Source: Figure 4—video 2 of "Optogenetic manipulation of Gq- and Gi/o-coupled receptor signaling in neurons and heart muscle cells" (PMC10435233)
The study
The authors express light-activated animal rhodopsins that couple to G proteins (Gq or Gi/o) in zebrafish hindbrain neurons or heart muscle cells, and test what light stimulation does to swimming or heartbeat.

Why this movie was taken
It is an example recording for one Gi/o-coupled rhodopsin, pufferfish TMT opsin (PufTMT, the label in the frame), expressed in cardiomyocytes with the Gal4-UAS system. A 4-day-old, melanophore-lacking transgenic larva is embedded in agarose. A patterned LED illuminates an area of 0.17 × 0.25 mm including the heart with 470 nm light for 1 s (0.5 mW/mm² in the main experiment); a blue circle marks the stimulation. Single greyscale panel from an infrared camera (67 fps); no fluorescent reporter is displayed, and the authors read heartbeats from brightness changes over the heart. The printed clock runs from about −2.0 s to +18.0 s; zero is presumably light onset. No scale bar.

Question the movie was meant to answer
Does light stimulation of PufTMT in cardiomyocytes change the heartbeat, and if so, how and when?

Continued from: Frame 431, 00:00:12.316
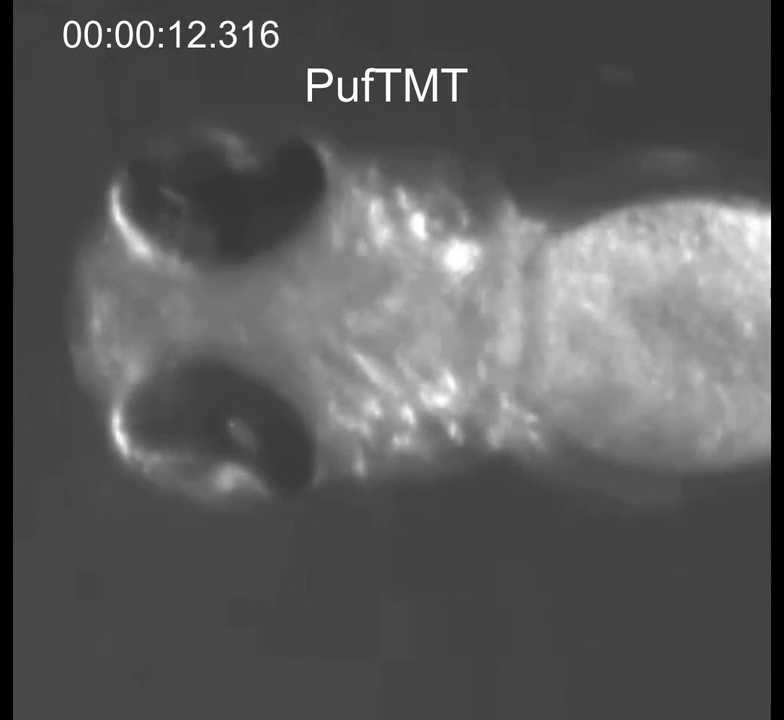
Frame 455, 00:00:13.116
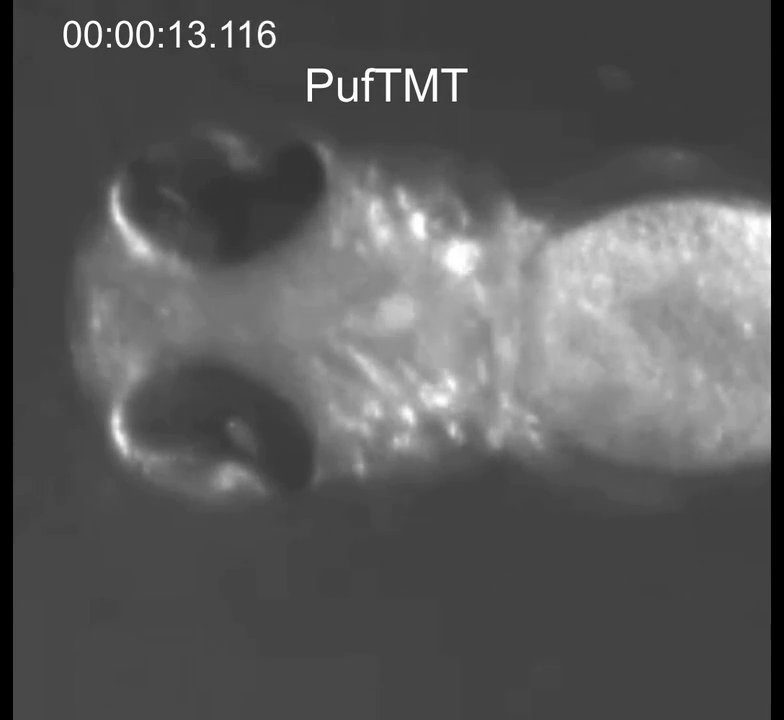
The heart has resumed repeated beating, so the contraction at 12.316 s was not a lone escape beat. The midline patch between the gill regions is faint until 12.583 s, bright at 12.716 s, shrinks and dims through 12.983 s, then is broad and bright again at 13.116 s, while the gill structures and yolk hold still. The diffuse pale area behind it is larger when the patch is faint, probably as blood and chamber walls shift between compartments.

The two bright phases are about 0.4 s apart, or roughly 2.5 beats per second, and the first interval of the run is a little longer. This matches the first bout but is only about 60% of the 4.3 beats per second before the light. The pacemaker thus fires again while still slowed.

Arrest and slowing together fit one graded brake. When residual GIRK current is large enough the pacemaker never reaches threshold, and when it is somewhat smaller the climb merely takes longer. Lowered cAMP, acting on pacemaker and calcium currents, could contribute to the slowing, but the movie cannot separate the two.

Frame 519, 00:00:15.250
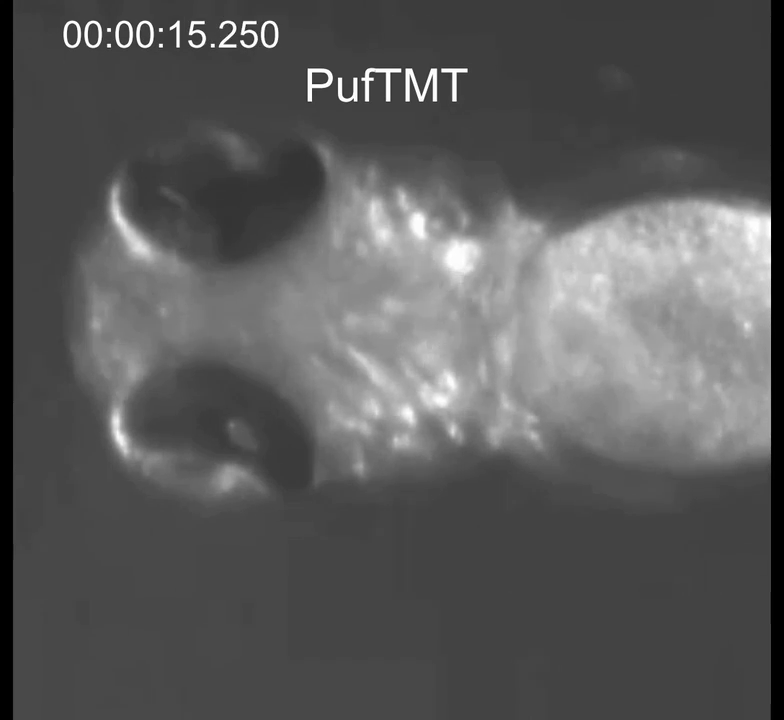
The heart beats about six more times, roughly every 0.4 s, and then stops once more after its last contraction at about 15.1 s. The midline patch between the gill regions brightens and is lost in turn, with losses near 13.2, 13.5, 13.9, 14.3, 14.7 and 15.1 s, while the gill structures hold still. The pale area behind it alternates with it, so blood is probably still moving between compartments on every beat. At 15.250 s the patch is only beginning to refill.

This second bout has lasted about eight beats over nearly 3 s, twice as many as the first, which fits a pacemaker gradually escaping the brake. Its rate, near 2.6 beats per second, stays well below the 4.3 beats per second before the light, and the intervals do not shorten as the bout goes on. Inhibition therefore eases between bouts without disappearing.

Gi/o drive is probably falling as PufTMT is shut off and Gα proteins hydrolyse their GTP, leaving enough GIRK current, or low enough cAMP, to slow each climb to threshold. Unlike the first bout, this one ends without clear progressive slowing.

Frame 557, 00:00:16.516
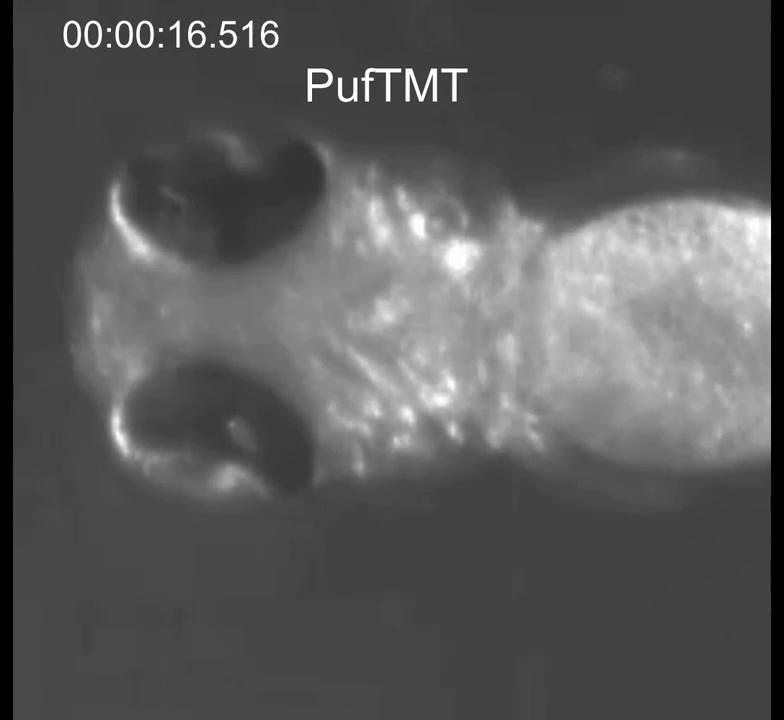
The heart rests in this interval, relaxing and filling without contracting, so its pacemaker has fallen silent again after the second bout. The midline patch between the gill regions, faint at 15.250 s, brightens steadily to about 15.7 s and then ever more slowly through 16.516 s, while the pale area behind it stops alternating. The tissue just ahead of the yolk slowly becomes patchy again. The same smooth refilling followed light onset and the end of the first bout.

Without the next beat, the patch needs more than half a second to approach its resting brightness, whereas during a bout it brightens in a step just before each contraction. Passive filling is probably slow, and atrial contraction normally completes it.

The rest has lasted about 1.4 s so far, some six baseline cycles. A remaining GIRK current probably holds the pacemaker just below threshold; lowered cAMP slowing its depolarisation could add to this. Spontaneous irregularity is a weaker explanation, because the rhythm before the light was regular.

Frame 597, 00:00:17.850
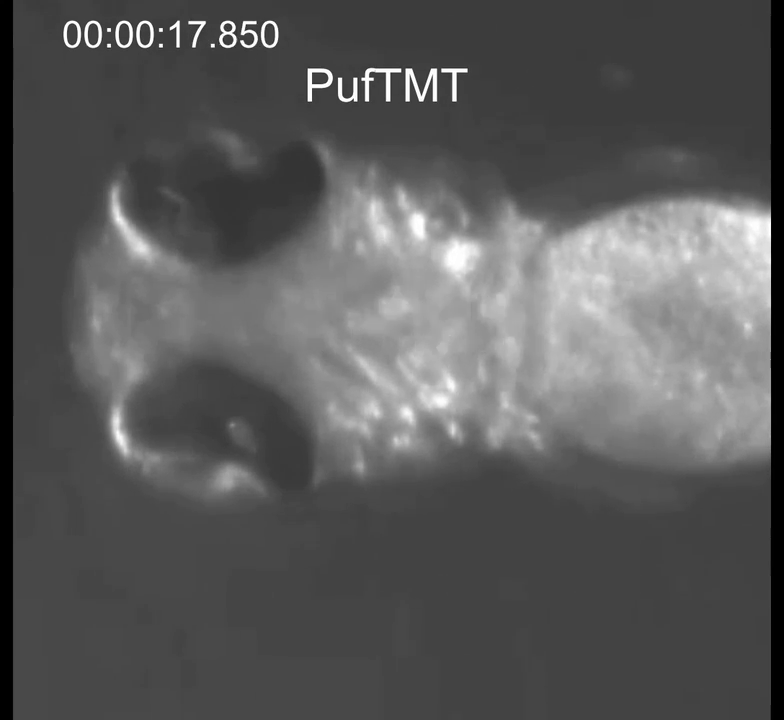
The heart stays quiescent until about 17.8 s and then starts to contract again, so nearly 17 s after the light went off its pacemaker still fires in bouts separated by rests. From 16.516 to 17.783 s the midline patch between the gill regions stays bright and the pale spots just ahead of the yolk remain distinct. By 17.850 s the patch is clearly dimmer and the tissue just ahead of the yolk brightens, although its spots are still separate.

This rest has lasted about 2.7 s since the last beat at 15.1 s. The three silent periods have thus shortened from about 6.5 to 3.8 to 2.7 s, while the bouts between them grew from four to eight beats. A brake that is slowly released would produce this trend.

Some active PufTMT probably still drives Gi/o, leaving enough GIRK current to hold the pacemaker near threshold. The 2 s before the light contained no such rests, which makes spontaneous irregularity unlikely, though a longer baseline would be needed to exclude it.

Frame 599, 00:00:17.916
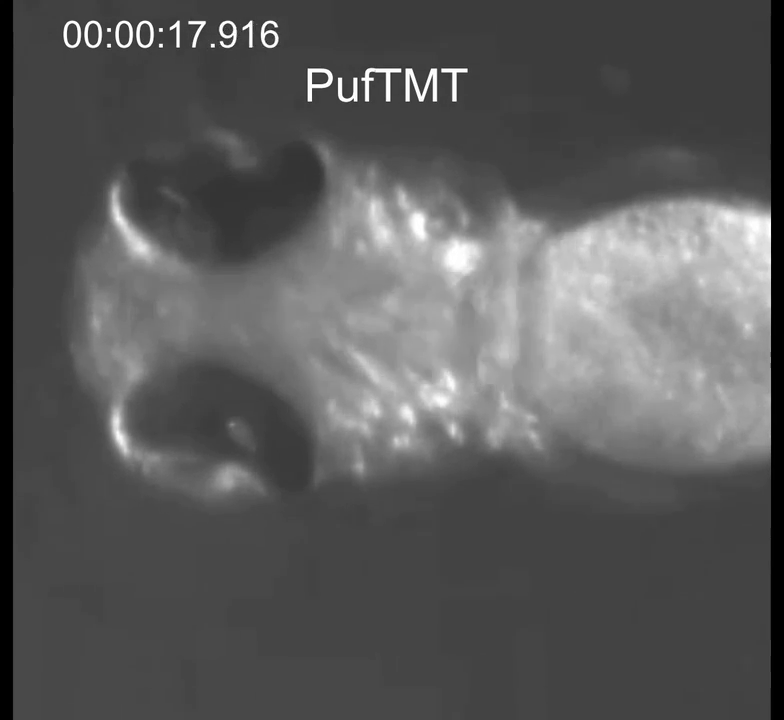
The heart carries the contraction that was starting at 17.850 s forward into what is probably the ventricle, so the pacemaker's impulse is still being conducted. Within 66 ms the midline patch between the gill regions loses most of its remaining brightness and its compact outline. Just ahead of the yolk, the separate pale spots merge into a more continuous band and a darker gap widens in front of it, while the eyes and gill structures stay put.

This resembles the beat that ended the second rest, in which the yolk-border tissue also smoothed into a band as the patch was lost. It fits rapid ventricular emptying after atrial contraction, as calcium released inside the cardiomyocytes drives shortening. Any Gi/o drive left from PufTMT is therefore too weak to block this beat, though it could still lengthen the rests between bouts. Whether another run follows cannot be seen here.

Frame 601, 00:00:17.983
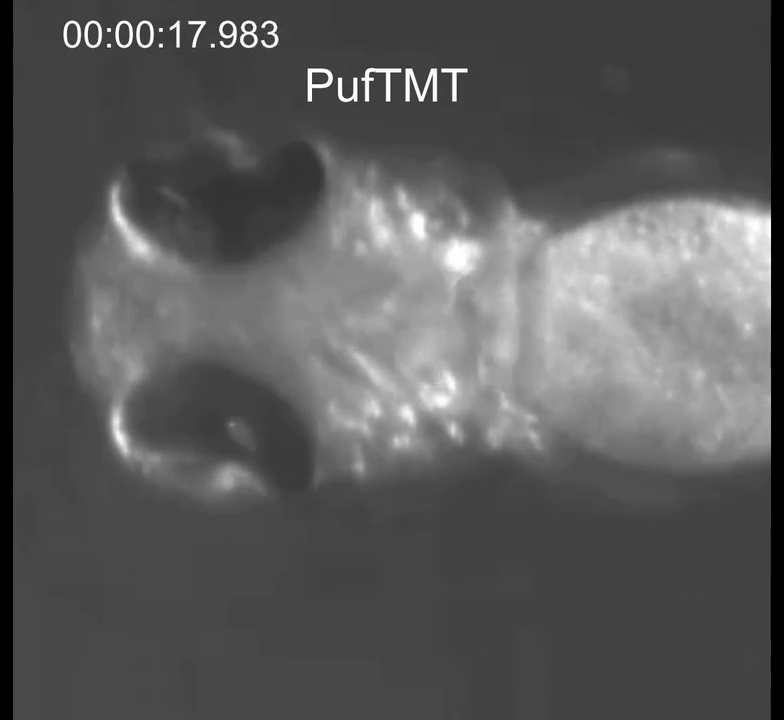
The heart is probably completing the ejection phase of this beat, with the ventricle still contracted and not yet refilling. The midline patch between the gill regions stays faint over these 67 ms, while a diffuse, rounded pale area forms just behind it, beside one gill cluster, and the darker gap ahead of the yolk-border band narrows. The band, gill structures and yolk barely move. The first recovered beat showed the same order: change near the yolk, loss of the patch, then this pale area. So excitation still probably passes from atrium to ventricle normally, and the pale area may be the shortened, thickened wall or displaced blood.

Residual Gi/o drive therefore seems to affect when the pacemaker fires more than whether an impulse spreads, as expected if GIRK current mainly delays firing. The recording ends here, before relaxation, so it cannot show whether another run of beats follows or when a steady rhythm returns.

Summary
The larval heart normally paces itself: inflow pacemaker cells depolarise, and gap junctions carry each impulse through atrium and ventricle. PufTMT should couple light to Gi/o, whose Gβγ opens GIRK channels and hyperpolarises these cells.

Before stimulation the heart beat regularly at about 4.3 beats per second. It kept beating for the first 0.6 s of the 1 s pulse, then stopped while the light was still on. It stayed silent for about 6.5 s while its relaxed chambers slowly filled. The first contraction came at about 7.1–7.3 s, moving forward from the yolk border. Recovery then came in bouts: four beats (7.1–8.5 s) at lengthening intervals, a rest of about 3.8 s, eight beats (12.3–15.1 s) at about 2.6 per second, a rest of about 2.7 s, and a further beat starting at 17.85 s as the recording ended. The silent periods shortened and the bouts grew, but the rate within them stayed near 60% of baseline.

Active PufTMT probably kept driving Gi/o in the dark, until falling potassium current let the pacemaker reach threshold. No molecule is visible, so this mechanism is inferred.

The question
Yes: light on PufTMT-expressing cardiomyocytes is followed by a reversible cardiac arrest. The midline patch between the gill regions brightens and fades with every beat until about 0.65 s, never does so from then until 7.1 s, and is lost with a contraction at 7.25 s. Arrest thus begins about 0.6 s after light onset and outlasts the pulse by about 6 s. A slowed, intermittent rhythm follows and has not returned to baseline by 18 s.

The movie settles the arrest, its timing and the incomplete recovery in this larva. One trial without an opsin-free control cannot by itself exclude a direct effect of light. The same study argues against that: after pertussis toxin, a PufTMT heart keeps beating through the same light, which also points to Gi/o. GIRK is supported by barium in hearts expressing lamprey parapinopsin, rather than by anything seen here.

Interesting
1. Recovery comes in bouts, with silences of about 6.5, 3.8 and 2.7 s separating runs of four and eight beats. Residual GIRK current could hold the pacemaker near threshold. Confidence in the bouts is high, and in their cause moderate. Longer recordings with long baselines and opsin-free siblings would test this; a low dose of barium should shorten the rests if GIRK causes them.

2. Beats within the bouts run at about 2.6 per second against 4.3 before the light, and the first recovered beat still spreads from the yolk border forward. Gi/o may slow or silence impulse generation while sparing conduction. Confidence is high for the slowing and moderate for the conduction, since the chambers are not outlined. Voltage or calcium imaging in atrium and ventricle, with light confined to the inflow or ventricle, would locate the block; a cAMP reporter would show whether cAMP shares in the slowing.

3. In every rest the midline patch brightens smoothly, fast for about half a second and then ever more slowly. The relaxed heart probably fills passively, with atrial contraction normally completing the filling. Confidence is moderate. Labelled red cells and a labelled myocardium would separate filling from wall movement.

